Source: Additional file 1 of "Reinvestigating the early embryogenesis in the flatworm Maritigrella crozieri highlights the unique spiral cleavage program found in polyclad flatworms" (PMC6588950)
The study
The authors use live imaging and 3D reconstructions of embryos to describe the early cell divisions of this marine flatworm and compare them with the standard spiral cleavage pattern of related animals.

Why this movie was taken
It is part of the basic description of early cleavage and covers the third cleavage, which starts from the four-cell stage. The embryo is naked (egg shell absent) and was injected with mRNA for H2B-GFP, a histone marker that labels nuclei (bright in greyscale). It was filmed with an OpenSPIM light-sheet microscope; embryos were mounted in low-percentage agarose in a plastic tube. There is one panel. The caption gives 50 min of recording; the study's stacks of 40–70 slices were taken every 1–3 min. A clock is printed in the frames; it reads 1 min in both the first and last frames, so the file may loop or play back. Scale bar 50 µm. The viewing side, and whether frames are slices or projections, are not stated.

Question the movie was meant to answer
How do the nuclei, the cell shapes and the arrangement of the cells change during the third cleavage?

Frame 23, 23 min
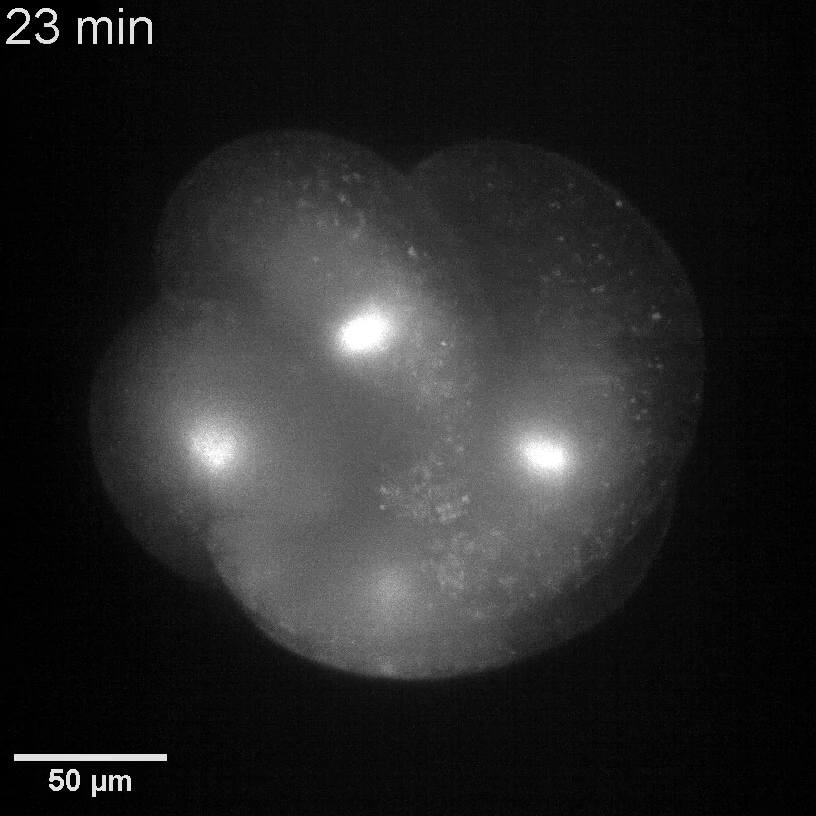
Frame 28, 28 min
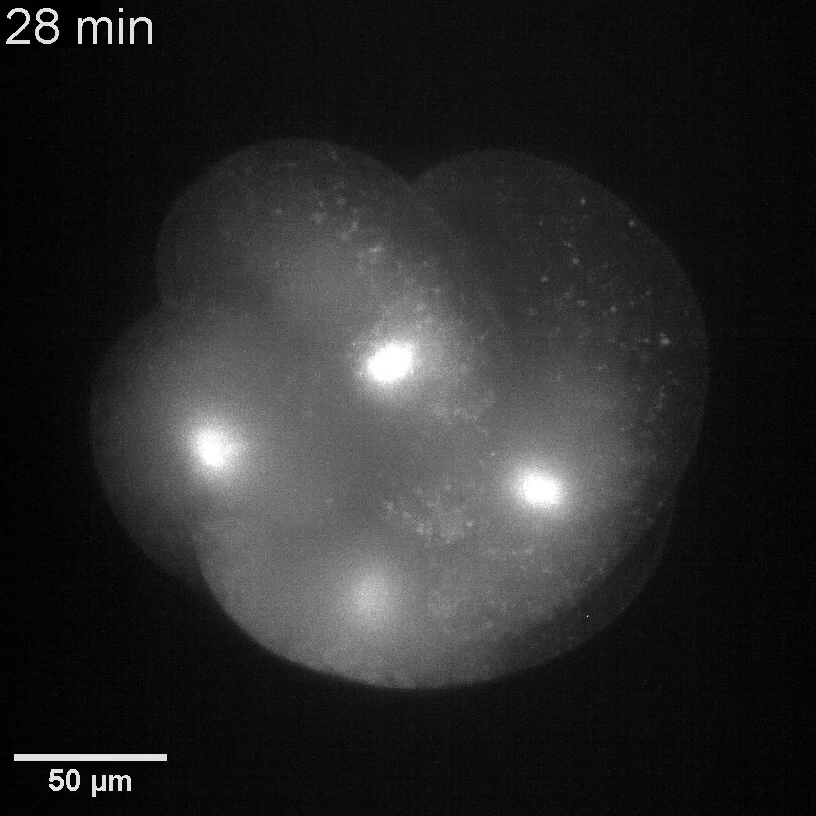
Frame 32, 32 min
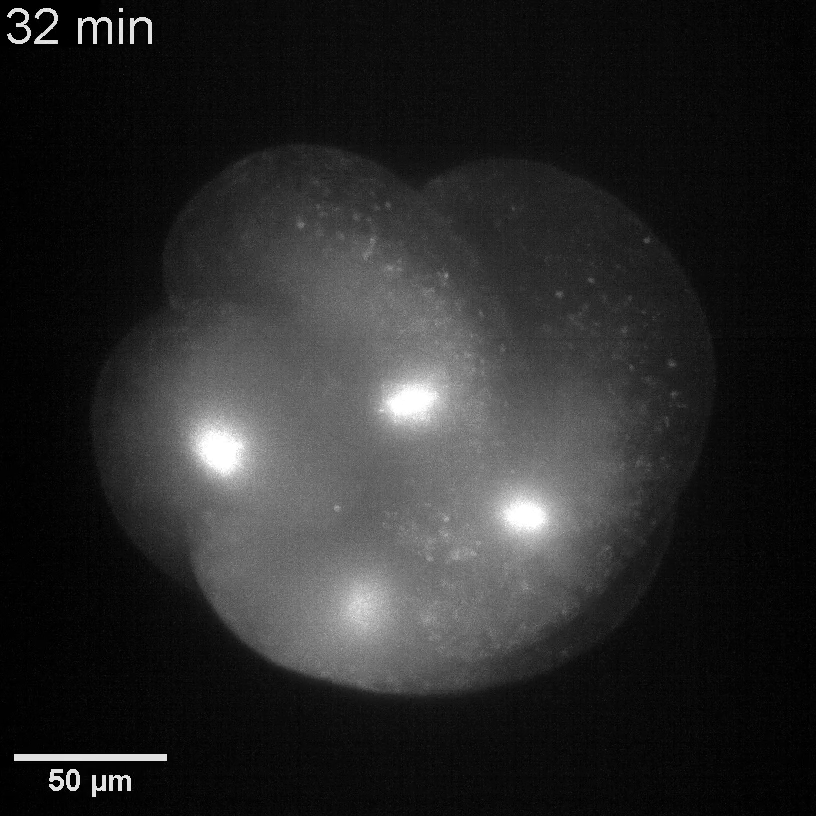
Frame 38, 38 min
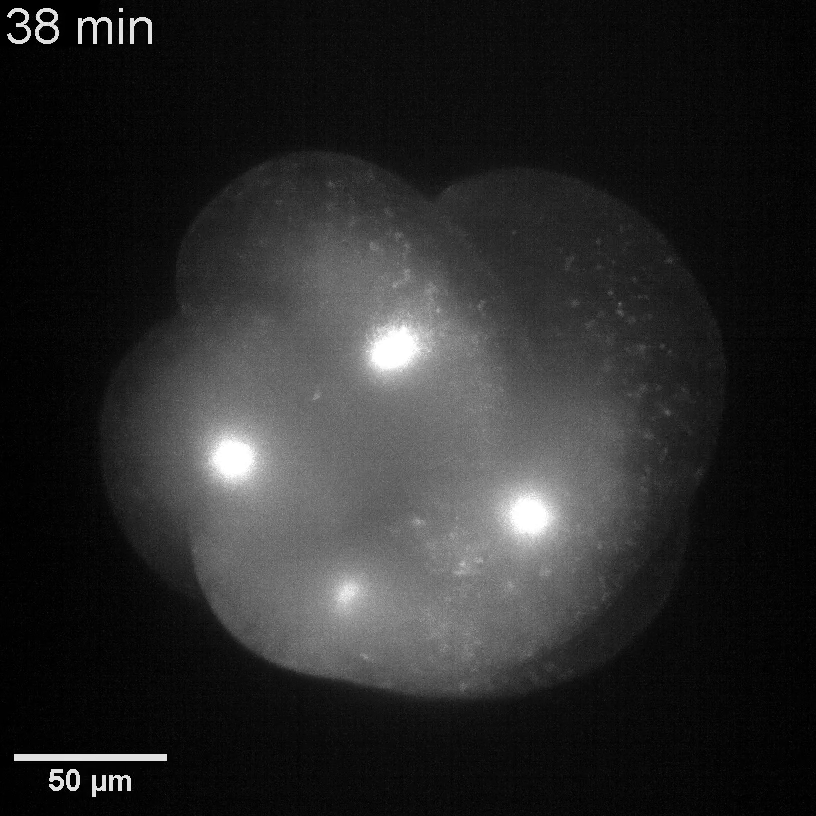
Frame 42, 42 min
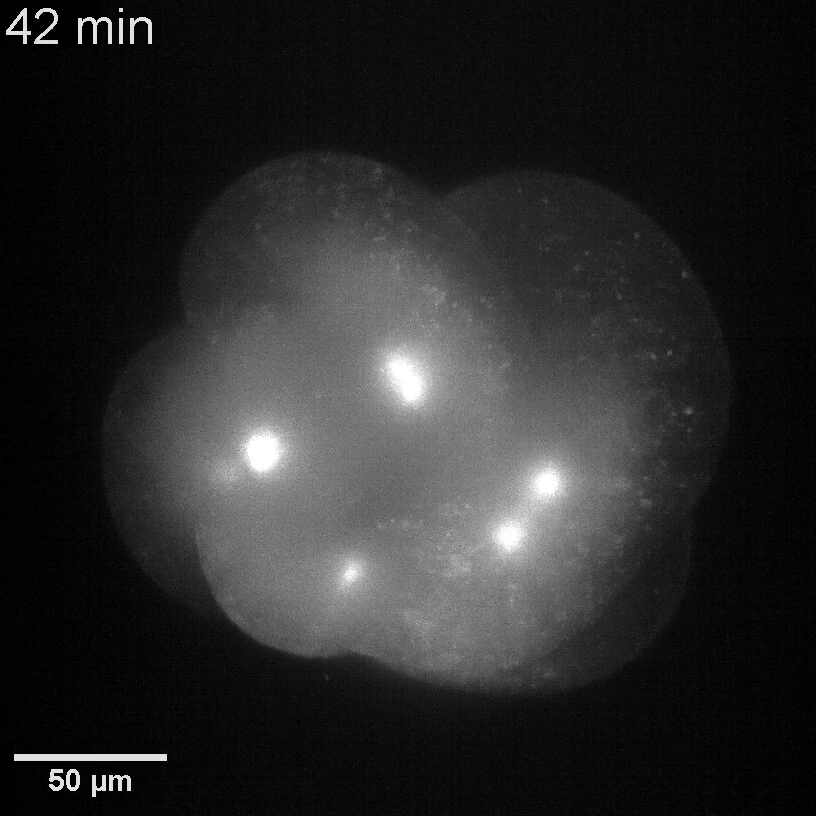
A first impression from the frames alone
Metaphase-like chromosome mass moves inward, then outward, along its later division axis. Seen: the H2B-GFP mass moves toward the embryo centre from about 26 to 30 min and narrows into a ragged bar by 32 min. It then travels about 19 µm back outward from 33 to 38 min, shifts slightly inward again, and splits at about 42 min at right angles to the bar. The other bright masses make no such reversal. Inference: the bar is a metaphase plate seen edge-on, so a formed spindle may slide along its own axis for several minutes before anaphase as opposing asters change their pull. Unequal cleavage usually needs one-way displacement toward a pole. A large excursion and return in only one quadrant is not explained by the background, and could be a search for the final division site or a difference between quadrants. Tilting of the cell is the main rival.

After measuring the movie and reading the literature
Chromosomes slide inward and back before dividing
In one of the four cells of a single flatworm embryo, the chromosome mass slid about 20 micrometres toward the embryo centre and back along the line on which it soon divided, while surface granules nearby did not turn back with it.

Limits first. The view is one limited-depth projection, no microtubules are labelled, and only one embryo is filmed at third cleavage. So the chromosome path can be measured, but a moving spindle cannot be shown.

A four-cell polyclad embryo is preparing for its unequal third cleavage. In 1 of its 4 cells the histone-labelled mass slides toward the embryo centre from about 26 to 32 min, goes back by 38 min, and starts inward again before splitting at about 42 min. It moves 19.4 µm in and 20.5 µm out relative to the outline. The outer edge along the same line is 67, 86, then 67 µm away. Jitter is about 0.5 µm and the threshold does not matter. The path lies along the later division line. The observation stands.

Three things narrow it. First, the other three masses return by only about 5 µm, so this is not shown to be a rule of this cleavage. Two of them do make long inward or sideways runs of 21 to 26 µm; the full return is the odd part. Second, the bar is not new at 32 min: the mass is elongated from about 10 min, loosens at 28-31 min and is sharpest at 32 min. Third, at later cleavages in another movie 0 of 7 masses moved there and back by 20 µm, though four did so by 7 to 8 µm, some with poor tracks.

Tilting was the main rival. Outside the glow of the nuclei, none of 113 overlapping granule patches near the mass moved back by more than 5 µm in three windows. While the mass returned, nearby granules went on inward by about 8 µm. The outline hardly turned. That speaks against the whole cell tilting. It does not exclude deep contents turning or moving in depth, and sharpness and size of the mass vary somewhat.

The outward half, with a ragged bar moving crosswise to itself shortly before anaphase, fits a formed plate best. The inward half could be a mass carried along during spindle assembly. Pulling asters, or a 'search' for a site, are untested.

The parts of the source paper read, and the figures viewed that bear on this stage, do not report it. The nearest opened work is on plate oscillation in frog tissue, with nematode spindles next. What is left as new is a slow, large return along the axis in one spiralian cell.

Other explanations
1. Spindle not finished (20%): a condensing nucleus or prometaphase mass is carried by its asters during assembly, and only later is a plate. For: least bar-like at f28-31, sharpest at f32; ragged edges appear only from about f26-27; elongation from f7-10 may be a flattened nucleus, so shape alone does not prove a plate. Against: at f32-38 it is ragged and bar-like and still travels 20 µm.

2. Motion in depth, or turning of deep contents under a fixed surface (13%). For: limited-depth single view; small blur and size changes. Against: whole-cell tilt predicts granules reversing, and none do; outline stable. The blur measure does respond to focus: B rises from 3.9 to 9.7 and L falls to 5.2 in its dropout frame, whereas T stays within 8.4-11.3. But in a projection good focus is not proof of constant depth, and the granules tested are superficial.

3. The plate moves between stationary poles (8%). For: off-centre plates can relocate (abstract of PMC4536468). Against: 20 µm is large; spindle length here is unknown.

4. Imaging artefact (2%). For: one-frame losses of L at f14 and f22. Against: T's path is smooth over 12 frames and threshold-independent.

Remaining about 2%: something else.

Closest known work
Nearest opened: PMC11297845 (opened in passages). Metaphase plates and spindles in Xenopus animal cap oscillate before anaphase, some cells do and some do not, and a pulling-force model gives reversals. Same: there-and-back motion before anaphase in only some cells. Differs: described as rotation and oscillation, period about 100 s, cells about 20 µm wide.

PMC5794175 (opened in passages): 42 nematode species; spindle displacement along the cell axis, and oscillations described as transverse. Same: off-centre positioning in an unequal division. Differs: zygote, transverse.

PMC5071606 (opened in passages): C. elegans metaphase spindle held very stably; a contrast.

PMC6588950 (source, opened in passages): one-way nuclear shift in 3A-3D before the fourth quartet.

PMC4929743 (opened in passages): same species, same type of microscope; mentions macromere nuclei shifting toward the vegetal pole; no reversal in the passages read; its movies not seen.

Abstracts only: PMC4536468 (plate recentring), PMC5640700 and PMC8691831 (ascidian unequal cleavage).

What is left as new: a slow (about 12 min), 20 µm, axial there-and-back in one spiralian blastomere, not found in ten searches.

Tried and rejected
Embryo drift or rotation: far too small. Whole-cell tilt or surface flow: granules do not reverse. Patches in a check that overlap the nuclear halo follow the nucleus; a check therefore excludes them. The same patch method in a check does pick up the nuclear motion, so its failure to find granule reversal is informative. Patches overlap, so the counts are not independent, and some lie over the neighbouring cell.

Saturation (two thresholds): no change. Splices or dropouts: L only. The backward-playing half is the same recording and is not a repeat.

The R track jumps to one daughter at f42 and is ignored from then. The first tracking of additional file 8 mixed the two panels' coordinates; a check corrects this. A check also shows what a check missed: 7.0-8.1 µm there-and-back in four masses (one with clean steps, 8.1 µm; two with steps of 4 µm or more), so moderate wander is not rare in this species. Cell identities there were not assigned.

